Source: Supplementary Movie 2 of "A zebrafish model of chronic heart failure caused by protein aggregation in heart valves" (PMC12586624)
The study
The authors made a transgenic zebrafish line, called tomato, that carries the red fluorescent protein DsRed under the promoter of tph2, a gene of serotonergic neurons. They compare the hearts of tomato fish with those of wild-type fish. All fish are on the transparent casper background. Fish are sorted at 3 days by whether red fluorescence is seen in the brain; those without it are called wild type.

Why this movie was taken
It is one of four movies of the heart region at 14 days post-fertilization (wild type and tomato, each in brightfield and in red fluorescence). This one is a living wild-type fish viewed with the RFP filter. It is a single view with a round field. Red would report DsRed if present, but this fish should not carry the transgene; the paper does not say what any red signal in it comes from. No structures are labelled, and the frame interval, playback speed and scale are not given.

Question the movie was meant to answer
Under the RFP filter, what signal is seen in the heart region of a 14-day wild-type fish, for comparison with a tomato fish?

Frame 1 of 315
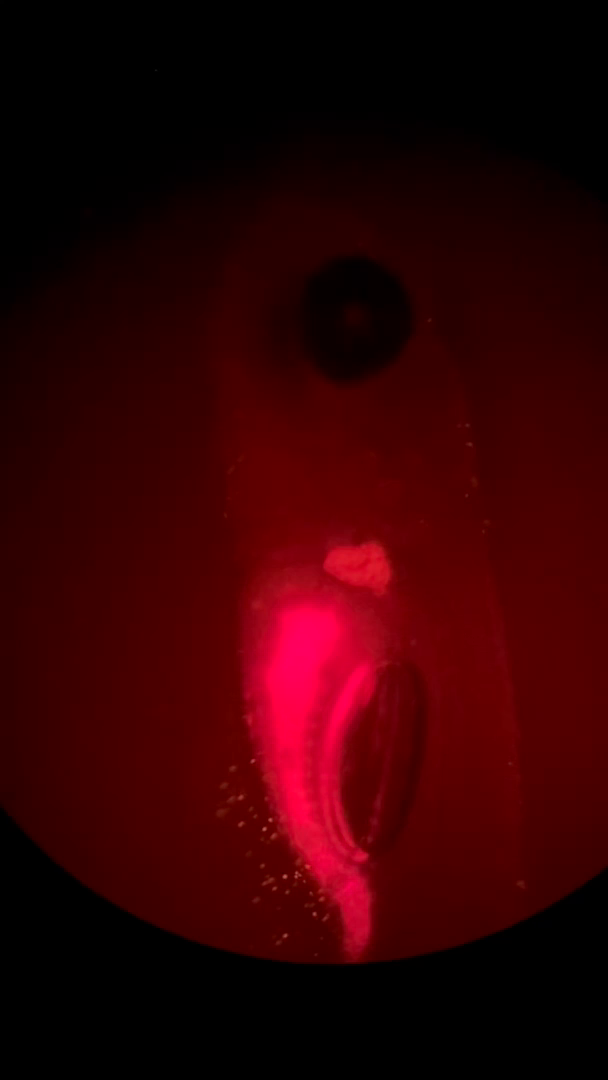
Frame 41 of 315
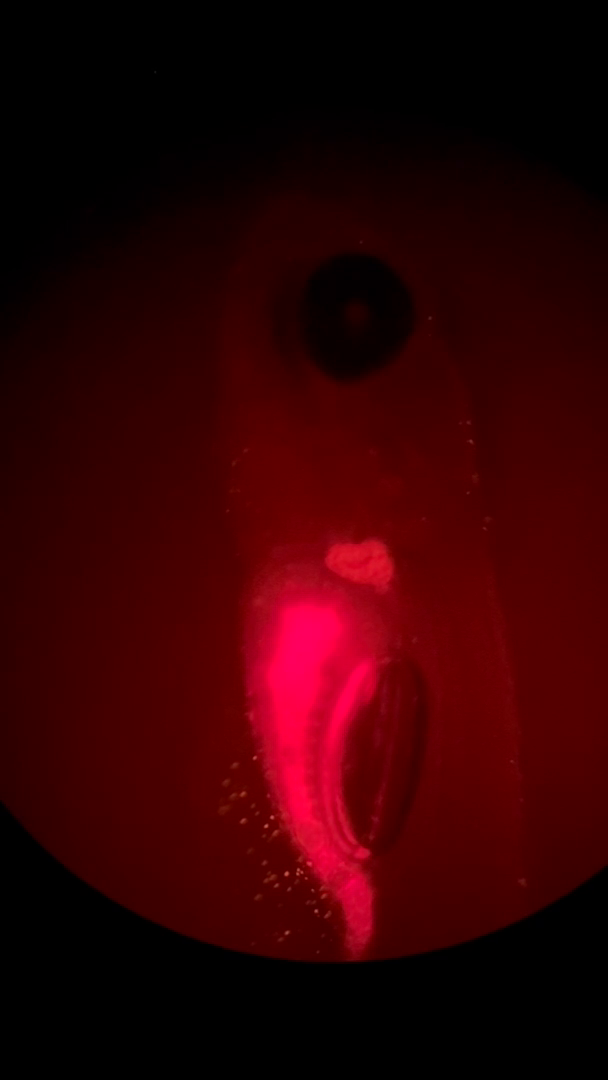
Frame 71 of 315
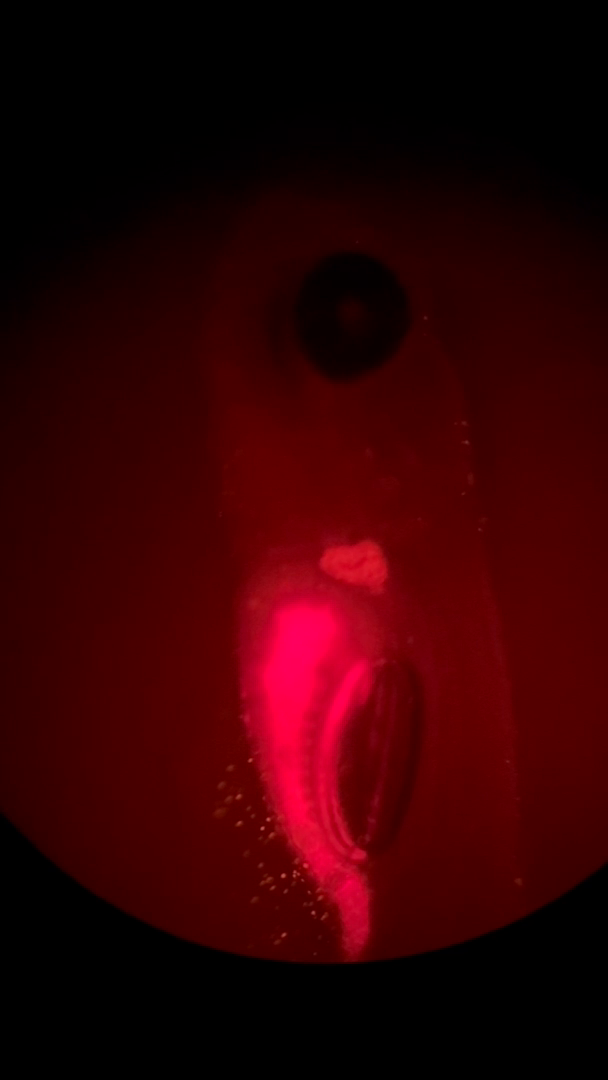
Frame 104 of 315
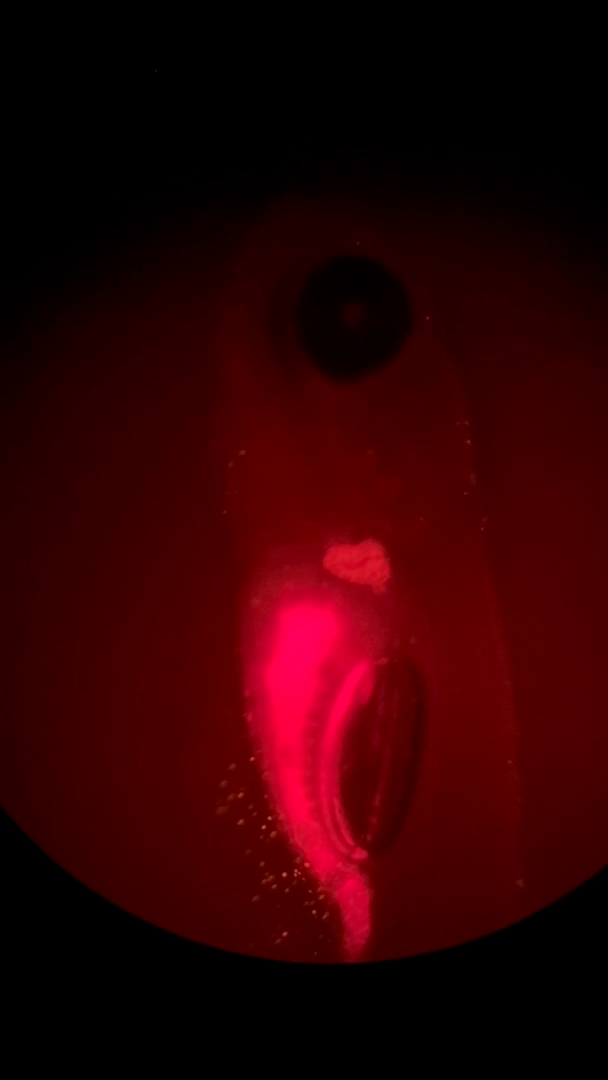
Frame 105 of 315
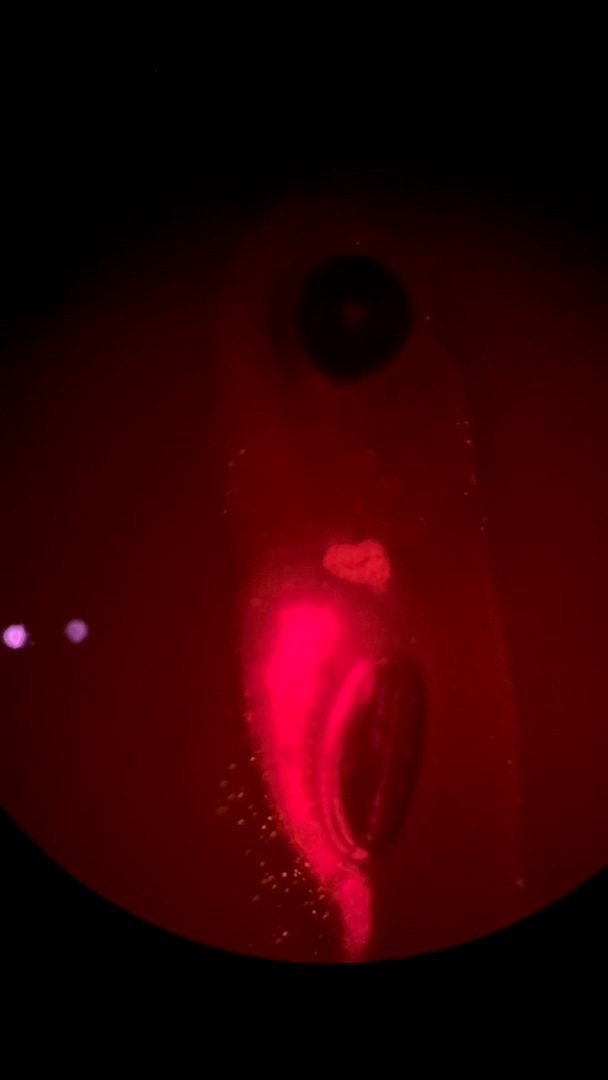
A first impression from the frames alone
A sharp, creased, strongly red-emitting body in a fish that should carry no DsRed. Frames: the clump is in better focus than the gut, differs slightly in hue from it, has a stable lobed outline, and lies apart from the saturated gut column. It is carried by each breathing stroke but does not fill and empty. The background names no source. Inference: possibilities include food or mucus held at the pharynx or oesophagus, pharyngeal jaw tissue, or an autofluorescent organ near the swim bladder front such as head kidney. The hue difference and separation make simple continuity with the bulb contents less likely. It matters because a bright compact body near the heart could be mistaken for transgene signal.

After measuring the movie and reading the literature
Red-glowing body beside the gut, no transgene
In one two-week-old zebrafish sorted as having no red protein, a sharp lobed body beside the front of the gut glows red with a different tint from the gut contents; a body with a similar position and tint shift is present in the one transgenic fish filmed, so it is probably natural tissue glow, possibly kidney, although food held in the gullet is not excluded.

A two-week zebrafish sorted as having no DsRed shows, under the RFP filter, a compact creased body between the gills and the swim bladder, at the upper front corner of the gut. The first reader's observation holds in all 315 frames of this one fish. The outline area varies by 1.5% and the brightness by 0.7%. The edge is about four times sharper than the gut front. At matched red, the clump has more green and less blue than the gut (13.4 and 36.8 against 3.5 and 46.3), so saturation does not explain the tint. It rocks with the trunk, within half a pixel of the gut.

What it is remains untested: there is no fed/fasted pair, spectrum, section or marker. Three comparisons narrow it. First, a body in a similar place is present in the one tomato fish filmed in red (2 of 2 fish), greener and less blue than its gut in 4 of 4 brightness bins. Second, in both brightfield movies the site is far less yellow than the gut food: b* 14 against 30-32 in wild type, 21 against 32 in tomato. The wild-type value survives deliberate errors in the landmarks. Third, in tomato the site is redder than its surroundings (a* 8.7 against 5.8), as blood-rich tissue would be.

Some results go the other way. Both sites are slightly yellower than their rings, the movies of each pair were not simultaneous, only one body is seen per fish, the tomato body's brightness in a fixed window drifts, and a 3-day wild type in Supplementary Fig. 1 has no discrete body there. That last point fits either food or a glow that arises later.

I put fixed autofluorescent tissue at about 62%, including about 40% for kidney tubule, whose age and coiled form fit what is published. Food in the oesophagus is at about 30%.

The source paper's claim concerns orange bodies at the tomato heart, which are not seen in this wild type and lie elsewhere. The body goes unmentioned in the passages and figures I checked. The practical caution is limited to these two fish: strong red sources of more than one tint can lie near the heart, one of them in a fish without the transgene by sorting. The nearest opened paper describes glowing excretory tubules in a mosquito; a red body here in an unlabelled zebrafish was not found in ten searches. It is at most a new case of a known kind.

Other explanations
1. Food or mucus held in the oesophagus/pharynx, about 30%. For: lies where the oesophagus should join; the gut holds bright food; fresh food could differ in tint; sites slightly yellower than their rings; absent at 3 days, before feeding (feeding onset is general knowledge). Against: far less yellow than gut food in 2 of 2 fish, wild-type area within 1.5% SD and no movement along a lumen, tomato body lies beside the gut axis.
2. Within the 62% for tissue: some non-kidney tissue (jaw bone or teeth, pancreas, other blood-rich tissue), about 22%. For: near the last gill arch; bone can glow. Against bone: no tooth-like points, no chewing motion relative to the trunk.
3. DsRed in a misclassified fish, about 4%. Against: the two orange bodies at the tomato heart are not seen here. Sorting used brain fluorescence only; genotype not tested. DsRed in this body in the tomato fish alone is also untested.
4. Optical artefact or reflected gut light, about 1%; anything else about 3%. In tomato, the patch over the swim bladder, probably gut light, has green below the gut's in 3 of 4 bins but above it in the brightest (28.0 vs 23.6), so tint alone is an imperfect discriminator.

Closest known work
Nearest opened: PMC10778832 (passages): mosquito Malpighian tubules hold autofluorescent granules that vary with stage and diet. Same: glowing excretory tubules. Differs: insect, and the passages concern mainly UV/violet excitation; no vertebrate kidney or red glow.
PMC12586624 (source, passages opened): same movies; body not mentioned.
PMC10052950 (opened, passages): zebrafish nephron review; coiled proximal tubule, mesonephros from 12-14 days; no autofluorescence in the passages read.
PMC4048157 (opened, passages): GFP-marked proximal tubule that moves forward and twists from larva to adult; glow is a transgene.
PMC3399848 (opened, passages): tubule coiling from cell migration up to about 5 days; transgene-marked.
PMC12626663, PMC8138006 (openings only): human proximal tubule cell autofluorescence.
Left as new: a red-emitting body in this position in an unlabelled 14-day zebrafish. I found no description in ten searches of open-access titles and abstracts, which is a weak absence test.

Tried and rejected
Phase-correlation tracking gave near-zero motion for gut and swim bladder while the eye moved 8 px; discarded for band-passed template matching. The frame-difference check in a check ran out of memory and was repeated in a check. Mean colour of clump against gut core rejected because the core is saturated; red-matched pixels used. A check failed on a missing module. Assigning the jerks to breathing or heartbeat was dropped for lack of a frame rate. An earlier statement that the swim-bladder patch matches the gut in two of three lower bins was wrong: its green is below the gut's in 3 of 3 lower bins and above it in the brightest.

